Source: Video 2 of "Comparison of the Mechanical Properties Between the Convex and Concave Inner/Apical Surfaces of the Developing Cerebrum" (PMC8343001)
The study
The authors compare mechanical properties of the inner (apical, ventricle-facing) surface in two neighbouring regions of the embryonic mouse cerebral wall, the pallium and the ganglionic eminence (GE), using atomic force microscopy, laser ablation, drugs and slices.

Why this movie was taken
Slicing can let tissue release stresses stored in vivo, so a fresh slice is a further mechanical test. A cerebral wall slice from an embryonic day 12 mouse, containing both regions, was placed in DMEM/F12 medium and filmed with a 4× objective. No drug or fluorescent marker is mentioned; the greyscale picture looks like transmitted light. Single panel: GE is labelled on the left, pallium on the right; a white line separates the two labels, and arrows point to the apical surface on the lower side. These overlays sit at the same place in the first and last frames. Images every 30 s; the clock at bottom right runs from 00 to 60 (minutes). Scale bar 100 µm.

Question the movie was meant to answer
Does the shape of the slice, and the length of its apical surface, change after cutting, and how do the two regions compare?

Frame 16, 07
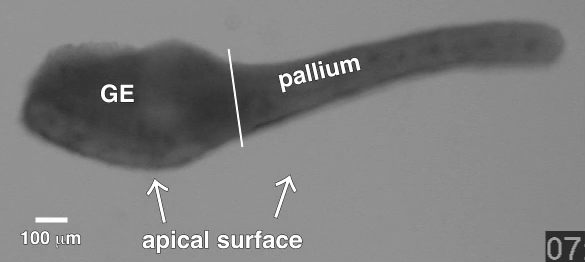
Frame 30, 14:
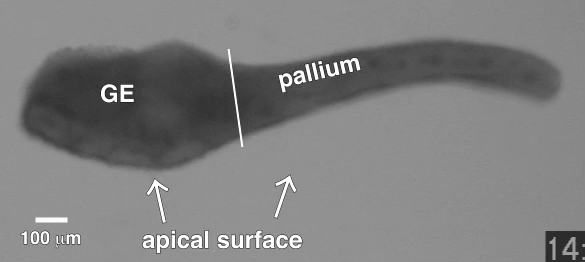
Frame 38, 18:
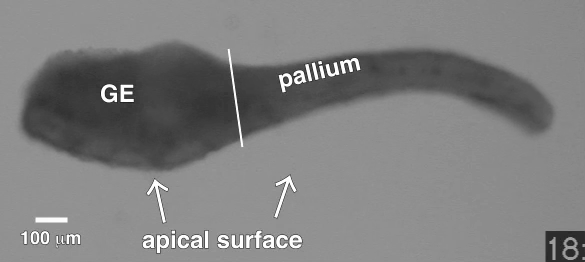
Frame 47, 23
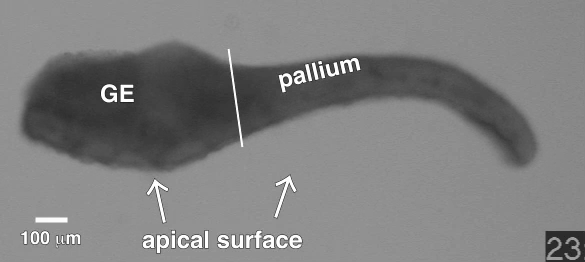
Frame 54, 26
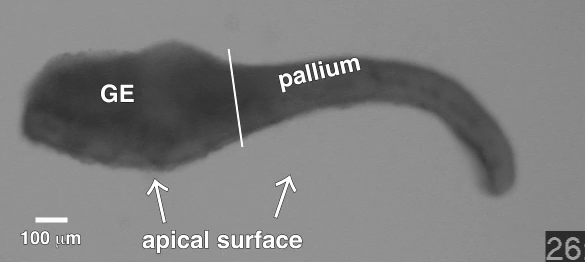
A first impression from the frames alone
A dark apical band appears first near the GE, then shifts distally along the pallium as curling starts. Seen: from about frame 11 to 24 a thin dark line sharpens along the proximal and middle apical margin. By frames 28-31 the darkest streak lies under the crest of the arch. By frames 35-47 it lies in the distal wall, while the proximal line has faded. Relative to the mid-wall dark spots, which move with the tissue, the streak appears to move distally, so tissue transport alone does not explain it. The notes describe only the distal band. Inference: a front could be travelling from the GE side to the free end. It could be endfoot contraction, the slice peeling off the dish, or a roll of the wall that changes the viewing angle. Any of these could explain why curling is delayed and then accelerates.

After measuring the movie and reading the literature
Moving dark edge line, probably optical, cause untested
In one slice of embryonic mouse brain wall, a dark line along the inner edge shows first near the base and later near the free tip as the slice curls, but bending does not follow it, so a travelling wave of contraction is not supported and a change in how a thick tilted edge is seen is more likely, though untested.

When an embryonic mouse cerebral wall is sliced, the pallium curls towards its apical side. The first reader saw a dark line there move from the GE end to the free end and suspected a travelling front.

What is seen, in one slice: the line and its shift are real. Near the GE its contrast rose from 3 to 12 grey levels by frame 19 and was gone by 34; at 275-295 px it appeared around frame 40 and reached 12-19. The basal edge stayed at about 0-5. Mid-wall spots moved only 6 px, the other way, so the tissue does not carry the line.

It is less of a wave than it looks. The 7 proximal stretches switch on in no significant order and go off within about 7 frames; only the 3 distal ones advance in clear order, about 4 px/frame. A compression refresh at frame 25 blurs the hand-over. The line later returns proximally.

Does it drive the curl? Mostly the timing says no. Bending speeds up nearly together from 100 to 295 px, at frames 28-32, while the line arrives anywhere from frame 14 to 40. In 5 of 5 middle stretches line contrast and bend rate are negatively related, though there the line does come before bending; in 3 of 3 distal stretches they rise together, and at 275-295 px 41% of the bend precedes the line.

The cause is untested. I first favoured progressive tilt, but the test I could run went against it: measured without a cap, the pale fringe outside the line does not widen as the line darkens. What remains is a softer optical reading: a rim of an already oblique, thick apical face, at nearly constant depth in the wall, changing visibility with local focus or height (about 55%). Slices in the group's assay were 250-300 µm thick, and the distal edge is soft from the start. A focus test was inconclusive. Real local darkening by contraction remains possible (about 22%), since the distal line darkens by about 18 grey levels beside an unchanged inner wall. A causal front is about 8%.

The paper reports curling and end-point shortening for six slices, not this line; Fig 6 shows a static pallial actin band. The group's earlier papers show the curl and its myosin dependence. No second slice movie exists here.

Conclusion: observation confirmed with limits in 1 of 1 slice; front not supported; probably optical, not proven. Depth imaging of several slices would decide.

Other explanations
(a) Real local subapical darkening as each stretch contracts or densifies, without a signalling front: about 22%. For: absolute darkening distally with unchanged inner wall, correlation with bending in 3 of 3 distal stretches, constant depth of the line. Against: 5 of 5 middle stretches (100-235 px) show a negative relation of line and bend rate (rho -0.30 to -0.64); the 2 nearest the GE (rho 0.35, 0.10) have a line with almost no bending. 
(b) Travelling contraction front that causes the curl: about 8%. Needs the line to lead bending. It does not do so consistently: 20% of the bend change is reached at frames 28-32 in all stretches from 100 to 295 px, whereas line half-rise spans frames 14-40; at 275-295 px, 41% of the bend is done before line half-rise. In the 5 middle stretches the line does precede bending (0-3% done at half-rise), which counts in its favour. 
(c) Peeling or lifting from the dish as a separate cause, changing focus: about 12%, overlapping the optical reading. For: delayed curling, soft distal edge. Adhesion was not measured. 
(d) Whole-field focus, lighting or compression alone: under 3% (background stable, basal control low). 
(e) Tissue transport: excluded by spot registration.

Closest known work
Nearest opened: PMC8343001 (same movie): curling and end-point apical shortening reported; the changing line and its timing against bending are not. 
PMC5122735 (passages): apical curling of E13 mouse slices at 4x, blocked by blebbistatin and Y-27632; same curl, no moving line in passages read. 
PMC5931692 (passages): slice-bending assay, 250-300 µm slices, fixed at 30 min; no time course of a line. 
PMC4309187 (review passages): curling as a stress-release test, citing Okamoto 2013 (not opened). 
PMC5783953 (abstract only): actomyosin fronts in theory, not this tissue. 
Searches on contraction waves, curling explants and slice-edge optics gave no match. 
Left as new: only the description, in one slice, of the line's order and its mismatch with bending.

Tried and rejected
Ref-minus-minimum darkness: contaminated by the dark GE side and text, replaced. One script crashed partway, rest rerun. Fringe widening from 9.5 to 13 px: withdrawn, the window was capped at 13 px; uncapped it does not widen. Wall narrowing at the inner threshold (47.5 to 42.5 px) partly reflects the flap growing paler; the outer threshold gives 53.9 to 49.7. Narrowing relates to line contrast with opposite signs: negative in the 4 stretches beyond 235 px, positive in the other 5, so it is not a general tilt signature. Spot-sharpness focus test: contaminated, inconclusive. The 10-45 px stretch could not be measured before about frame 40 in checks (softness) and 33. Basal values at 50-130 px are contaminated by text. Apical edge softness before frame 40 there is not used. Geometry after frame 64 comes from a midline with some jitter near the GE; the late return was also checked by eye. GE margin: no comparable moving line by eye, not measured.

